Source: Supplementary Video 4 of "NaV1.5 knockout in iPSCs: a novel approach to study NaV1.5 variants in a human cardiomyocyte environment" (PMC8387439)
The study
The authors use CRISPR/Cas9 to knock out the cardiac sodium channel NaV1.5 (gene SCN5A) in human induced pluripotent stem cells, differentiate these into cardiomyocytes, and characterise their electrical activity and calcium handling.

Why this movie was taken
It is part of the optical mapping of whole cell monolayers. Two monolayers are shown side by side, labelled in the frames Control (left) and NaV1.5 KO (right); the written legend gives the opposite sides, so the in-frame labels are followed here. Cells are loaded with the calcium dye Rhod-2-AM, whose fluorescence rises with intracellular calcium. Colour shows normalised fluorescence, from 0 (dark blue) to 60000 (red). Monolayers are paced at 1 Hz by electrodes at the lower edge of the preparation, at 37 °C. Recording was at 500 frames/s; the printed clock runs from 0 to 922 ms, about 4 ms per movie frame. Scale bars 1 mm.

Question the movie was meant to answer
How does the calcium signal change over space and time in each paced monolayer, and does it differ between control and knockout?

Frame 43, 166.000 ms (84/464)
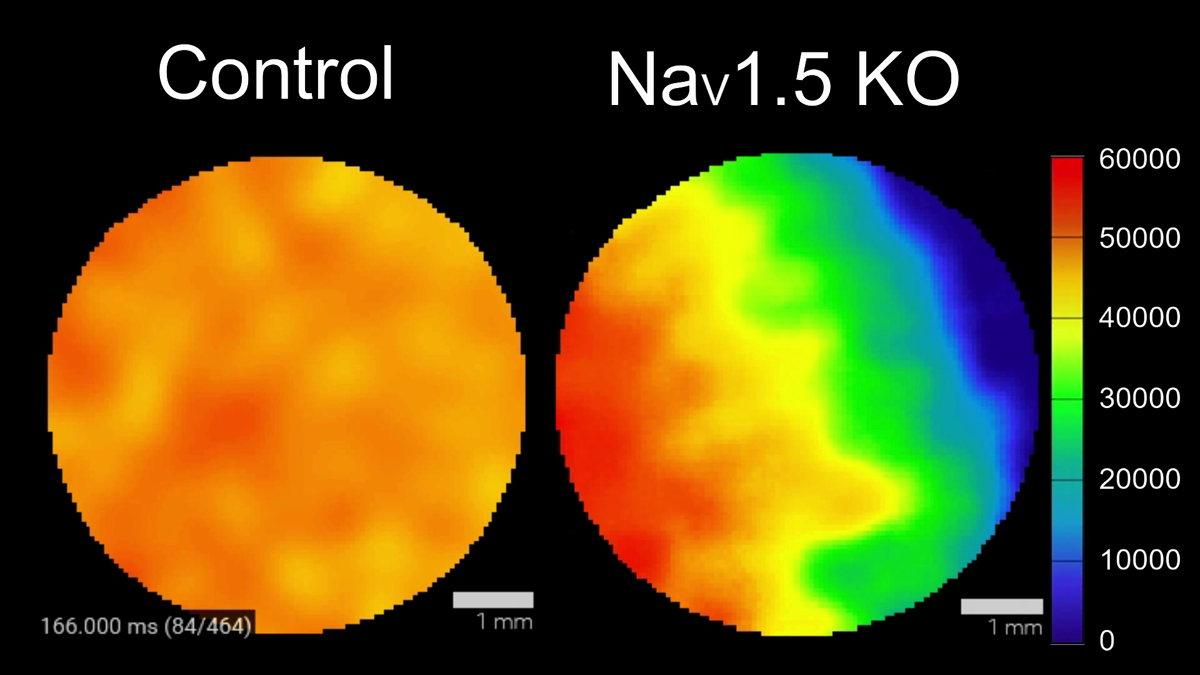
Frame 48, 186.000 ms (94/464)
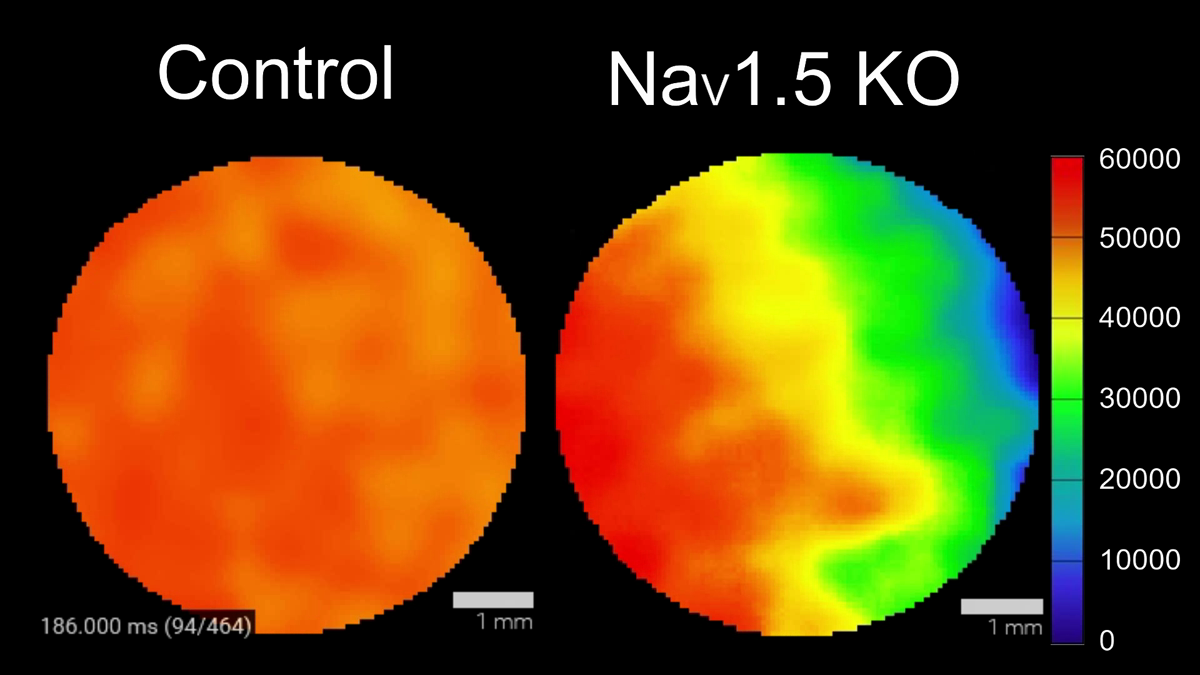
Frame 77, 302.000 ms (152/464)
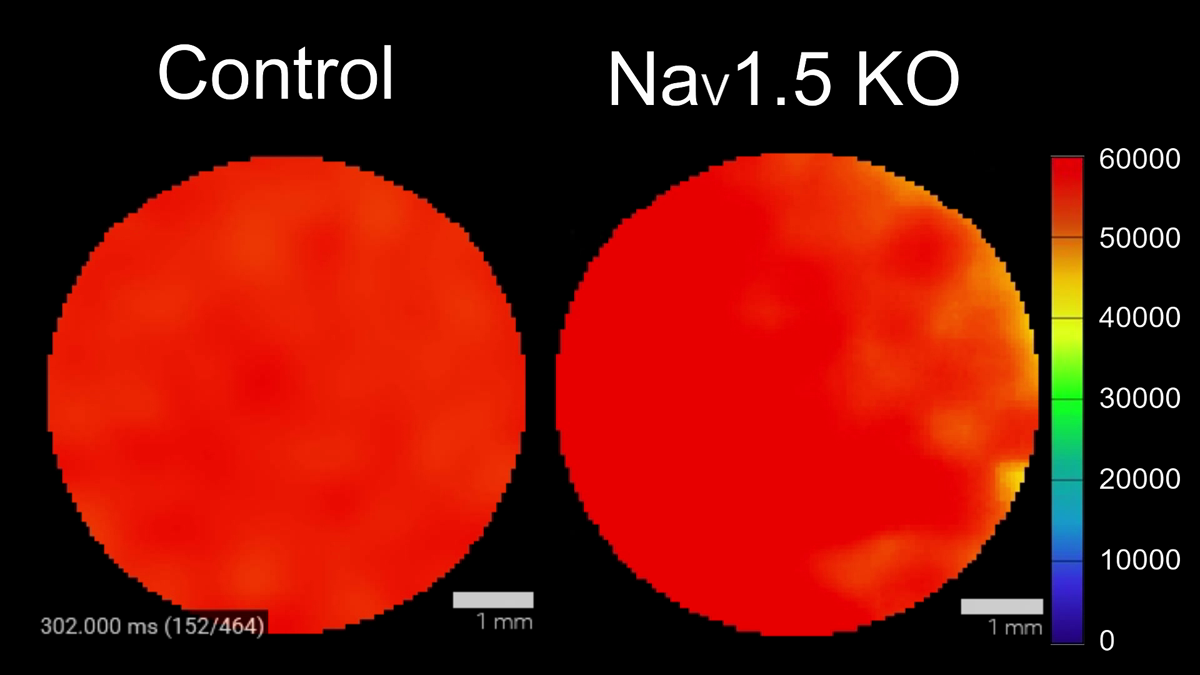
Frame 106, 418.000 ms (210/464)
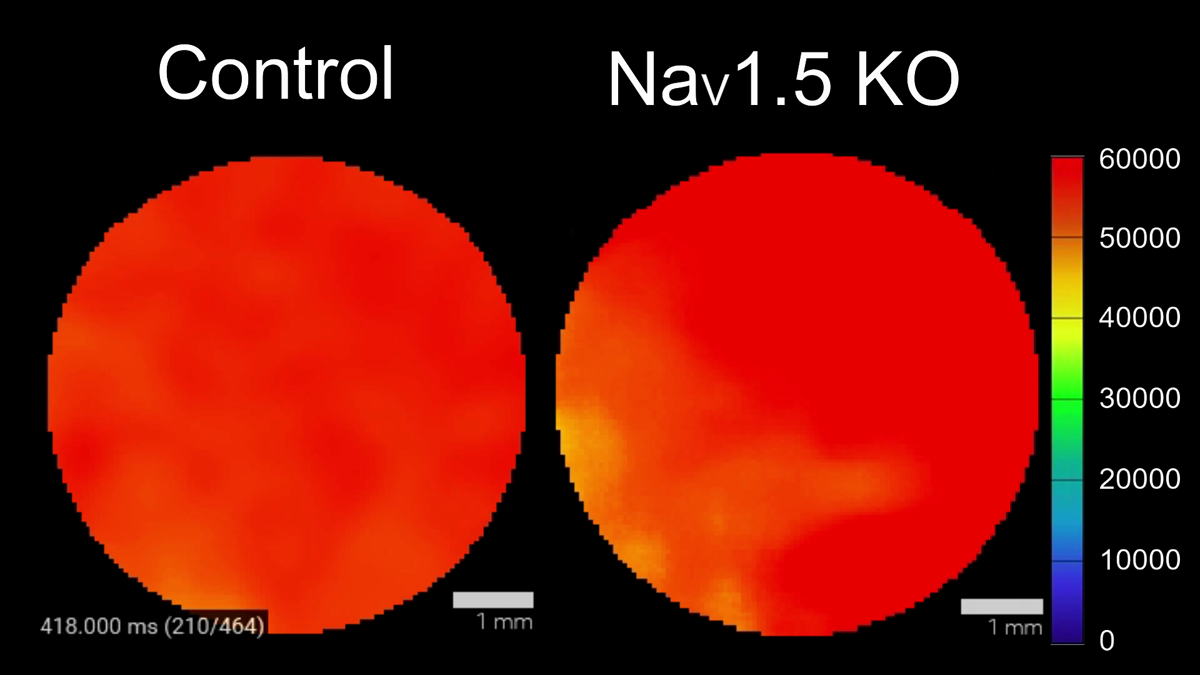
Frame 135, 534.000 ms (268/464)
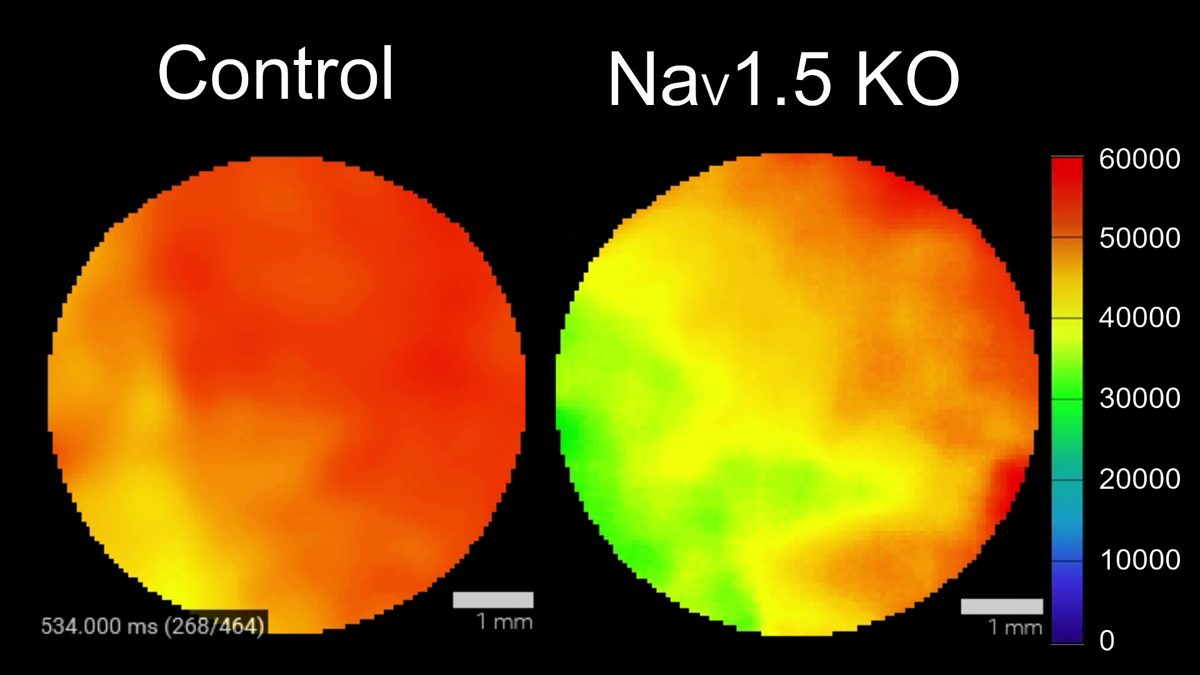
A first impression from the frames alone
Knockout islands that fill late also relax late, and the island that fills early relaxes early. Seen: the upper-side pocket that stayed low during filling (frames 40-60) sits at about the same place as an island still near the ceiling when its surroundings begin to fall (frame 113). The round far-flank island that reached the top ahead of its neighbours (frames 67-77) lies where an early-falling patch appears (frames 126-135). A far-flank spot that lagged in filling (frames 67-86) coincides with a patch that stays higher in recovery (frames 159-168). Inference: a local difference in dye or scaling would make a cell cross a fixed level early on the way up and late on the way down, or the reverse. Early-early and late-late pairing instead implies a shift of the whole transient in time, or linked differences in rise and duration. The knockout front may therefore carry hidden delays that its smooth leading edge does not show, or the sheet may be a mosaic of patches with their own calcium kinetics. The notes mention some of these islands but do not connect rise to decay. Positions were matched by eye.

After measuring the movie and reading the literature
Slow-filling calcium patches also relax late
In one filmed beat of one sheet of human heart-muscle cells lacking a sodium channel, all 20 patches picked out as early or late in filling with calcium had the same sign when calcium fell through the same level, although the wave reached nearly all of them almost on time; the cause is untested.

What cannot be tested comes first: the file holds one full beat, one calcium sheet per genotype and one pacing side, with no voltage signal in the same sheet and no map of dye loading. Cause and permanence are therefore open.

A calcium wave crosses the knockout sheet behind a smooth edge, but the region behind it fills unevenly. I turned colours back into fluorescence and timed each block of the sheet at several levels, rising and falling. All 20 early or late patches keep their sign when falling through 45,000, against at most 15 in rotated maps; 18 of 20 keep it at 25,000. Many lags are small: 15 of 20 reach one movie frame. The maps correlate at 0.79 in the core and 0.67 without the conspicuous bulge and bay, beyond every rotated map. Of the three named islands two behave as described; the upper pocket is late only early in the fall.

Most patches do not simply receive the wave late. The foot of the rise carries less than a third of the later lag in 19 of 20, though a slight same-sign trend remains in 15. Moving the whole signal, scaling it or stretching it fits poorly. Keeping the foot on time and delaying the rest fits best; adding a slower component is second, which corrects my first ranking. Neither fits the upper half well. The lower bay is partly an exception, as the wave also arrives late there.

So the reader's pairing is right, and the exclusion of gain and offset is right. A late-firing patch is unlikely, but a delayed second phase of release is not excluded, nor is uneven dye buffering or dye in slow compartments. Contraction is not fully excluded, since blebbistatin is described explicitly only for voltage recording.

Evidence against a broad claim is substantial. The previous beat's tail agrees in only 11 of 16 patches. The control sheet pairs weakly: 0.35, and 18 of 27 patches against a null maximum of 17. The voltage movie's knockout sheet shows no pairing at the matched level, 10 of 17, yet shows it at the lowest fall level, 15 of 17. Nothing ties the effect to loss of the sodium channel. The peak is clipped.

The paper calls calcium propagation uniform in both lines, shows smooth activation maps and gives one kinetic value per sheet. The nearest known result is variation of calcium rise and decay between neighbouring cells in mouse heart. What remains is a modest new case: a signed rise-fall pairing in patches of a stem-cell sheet, seen once.

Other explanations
1. Whole signal late because the patch fires late: about 8% for the small islands. For: same sign in 20 of 20. Against: foot ratio under one third in 19 of 20; blur does not hide a late foot. The lower bay does also arrive late, so it contributes there.
2. Dye buffering or dye in slow compartments, as the source of the later-phase difference: about 30-35%. For: indicators buffer calcium and alter its time-course, and this can pair late with late, so the reader's exclusion of dye holds only for gain and offset. Against: nothing tested; no loading map.
3. Voltage differences (local action potential duration) driving calcium: about 10%. For: S3 shows a partial rise-fall pairing at the latest fall level (0.42). Against: absent at matched level, and S3 is not shown to be the same sheet.
4. Contraction artefact: about 10%. For: Methods name blebbistatin for voltage recording, not explicitly calcium. Against (inference): a displacement should bias fluorescence one way throughout, while late patches are low in the rise and high in the fall.
5. Gain, offset, display scaling: under 3%; wrong sign.
6. Only bulge/bay: rejected, upper half alone 0.67.

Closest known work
Nearest: PMC4290493 (opened, passages). Same: calcium time to peak and decay vary between adjacent myocytes in intact mouse heart at steady state. Differs: single-cell scale, mouse; I saw no rise-decay correlation across cells. Left as new: a signed rise-fall pairing in patches about 0.6-0.8 mm wide in one stem-cell sheet.
PMC9917890 (opened, passages): calcium decay differs by region of sheep left atrium; no pairing with rise.
PMC11649530 (opened, passages): regional voltage-calcium latencies at half rise and half decay in mouse hearts; no patches.
PMC10487143 (opened, passages): same group's review; activation taken at half-upstroke, the half activation-to-peak time represents slower RyR release, indicators buffer calcium.
PMC1800305 (opened, passages): indicators alter calcium time-course.
PMC10076390 (opened, passages): variable hiPSC cardiomyocytes; no spatial map seen.

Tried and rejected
Four detrendings keep the correlation; rotation/flip nulls for r and for sign counts; no high-pass; bulge/bay removed. Whole shift, blur, gain, offset, stretch. Slow-component mixing demoted from best to second after a scan of time constants. Previous-beat tail as a repeat test: inconclusive, 11 of 16. First S3 attempt crashed, rerun, and the missing nulls added. Small plateaux near 30,000 and 40,000 remain after colour inversion, so other levels were used.

